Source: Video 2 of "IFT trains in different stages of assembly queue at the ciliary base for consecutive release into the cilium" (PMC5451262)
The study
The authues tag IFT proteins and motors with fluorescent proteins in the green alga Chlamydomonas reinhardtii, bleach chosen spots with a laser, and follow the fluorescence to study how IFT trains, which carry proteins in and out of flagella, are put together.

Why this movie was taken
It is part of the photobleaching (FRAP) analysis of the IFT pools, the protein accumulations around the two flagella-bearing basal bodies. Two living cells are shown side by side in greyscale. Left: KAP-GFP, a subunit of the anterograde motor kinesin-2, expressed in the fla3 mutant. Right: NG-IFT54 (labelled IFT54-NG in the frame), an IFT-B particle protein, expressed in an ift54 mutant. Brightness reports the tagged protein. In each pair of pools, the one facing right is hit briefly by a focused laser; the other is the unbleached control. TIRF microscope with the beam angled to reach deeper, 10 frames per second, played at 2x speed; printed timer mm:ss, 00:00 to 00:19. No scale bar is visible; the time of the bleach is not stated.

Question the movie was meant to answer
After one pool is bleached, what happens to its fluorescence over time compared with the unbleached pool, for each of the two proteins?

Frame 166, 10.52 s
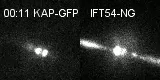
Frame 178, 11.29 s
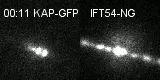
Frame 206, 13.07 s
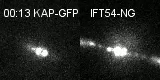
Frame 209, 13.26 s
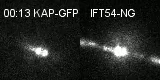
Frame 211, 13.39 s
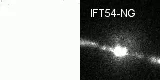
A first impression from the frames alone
The IFT54 pool refills in a plateau and then a step as inbound IFT54 reaches it. Seen: after a partial, grainy recovery by about 8.5 s, the bleached pool barely changes until about 10.5 s. It becomes nearly saturated around 10.9-11.3 s, as an inward-moving clump merges with it, and is a full lobe by about 12-13 s. An earlier rise (about 6.4-8 s) also coincides with inward-moving signal. Established: exchange with a large diffusible supply would be expected to give a smooth curve. Inference: part of the IFT-B may pass directly from an arriving retrograde train into the pool of the next trains, without first mixing with the cell body. Alternatives: simple optical overlap of the clump with the pool, or display clipping turning a smooth rise into an apparent step.

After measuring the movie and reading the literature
Bleached ciliary pool refills in two phases
In one algal cell, a bleached store of the transport protein IFT54 at the base of a flagellum stopped refilling while few bright trains came back and jumped once when they resumed, which fits the source paper's own finding that returning IFT54 re-enters this store but does not by itself prove the cause.

Chlamydomonas keeps a store of IFT proteins at each of its two basal bodies. Here one IFT54 store is bleached, and the first reader saw it refill in two phases, the second as a bright inbound clump reached it.

What is seen is one event in one cell. The bleached pool rises to 155 grey levels by 8-9 s, creeps to 162 by 10.5 s, climbs to 199 by 12-13 s and stays near 201. The step survives the obvious checks: smooth, clipped recoveries with the measured noise did not produce it in 1000 trials, and rarely (p=0.03) with doubled noise; the rim of the pool alone is weaker evidence. The unbleached pool and cell-body haze are steady. KAP-GFP in the other cell shows no such step after either of its two bleaches.

The cause is less secure. The kymograph shows few bright inbound tracks at about 8-10 s and a stream from 10.2 s, matching plateau and rise. The gain outlasts the clump. But of six arrivals counted after the bleach, only three were followed by a gain; two of those belong to the same step, and the brightest arrival, at 14.7 s, added nothing beyond a change also seen in the control pool. Over the whole trace, arrivals explain little. The early rise cannot be credited to arrivals, since KAP refills as fast. In the only other testable movie, Video 7, the pool rises with the first returning train, but so does the unbleached side. Bleaching inbound trains, or unclipped traces from many cells, would be the real tests; neither is possible here.

The best reading is still that returning unbleached IFT54 tops up recruitment from the cell body, mainly because the source paper shows it by other means. It reports that IFT-B re-enters the pool and is partly reused directly, that an arriving train adds up to 25% to the NG-IFT54 pool (Figure 5C), and that about half the pool comes from retrograde trains (Figure 3 supplement 3). The step here, about 23% on a clipped scale, is of the same order. Direct passage into outgoing trains is untested in this movie.

The paper even plots an uneven NG-IFT54 recovery after tip bleaching stops (Figure 3 supplement 1C). What remains new is only the stepped shape after bleaching the pool itself, for which Figure 2 gives a kymograph and a recovery time. A review describes the same semi-open idea. The finding is a real, single illustration of the paper's own result.

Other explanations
1. Uneven recruitment or assembly from the cell body coinciding with arrivals (about 22%). For: 3 of 6 arrivals give no gain; early refill is as fast in KAP as in IFT54, so much of it needs no retrograde source. Against: timing of the main step; the paper's bleaching of whole flagella.
2. Optical overlap of the inbound clump with the pool (about 5% as sole cause). For: best lag only 0.2-0.3 s, transient 10-20 level swings in the rim, and rim gains after 7.3 s vanish later (+18.5 to -2.4). Against: the main step persists for 7 s in the pool.
3. Display clipping (below 2%): smooth clipped recoveries did not reproduce the pool step (0 of 1000).
4. Focus, drift or glow from the other pool (about 5%): control pool and haze steady, but lateral drift could not be measured well.
5. Departure of bleached trains opening sites for bright protein: invisible, not excluded, may act together with arrivals.

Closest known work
Nearest: PMC5451262 (the source; opened). Same protein, cell type and effect: returning trains raise the NG-IFT54 pool by up to 25% and part is reused directly; an uneven NG-IFT54 pool recovery is already plotted after FLIP (Fig 3 supplement 1C). Left as new: only the stepped shape in a pool-bleach recovery, in one cell.
PMC4015504 (review; opened): sets out closed, semi-open and open models and reports that base recovery of GFP::IFT52 in Trypanosoma depends on how long trains spend in the flagellum. Different organism and protein; no single-arrival steps. The original Buisson et al. 2013 was not found or opened.
PMC5662288 (passages opened): IFT27 returns on retrograde trains, KAP mainly by diffusion; supports the KAP contrast, does not treat pool refill.

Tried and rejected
Rejected as sole causes: clipping, noise on a smooth curve for the pool box, focus, clump overlap. Tried and came out against the reading: arrival-by-arrival test, 3 of 6 positive, 2 of 4 at the second site, brightest negative; lag correlation; whole-trace model R2 0.14, p=0.11; rim box against doubled noise, p=0.84; Video 7 confounded by the unbleached side. The circular-shift p at 6.8-12.5 s is optimistic: few independent arrivals, window chosen after seeing the trace. The earlier rise at 6.4-8 s could not be tied to arrivals, because KAP refills as fast then.

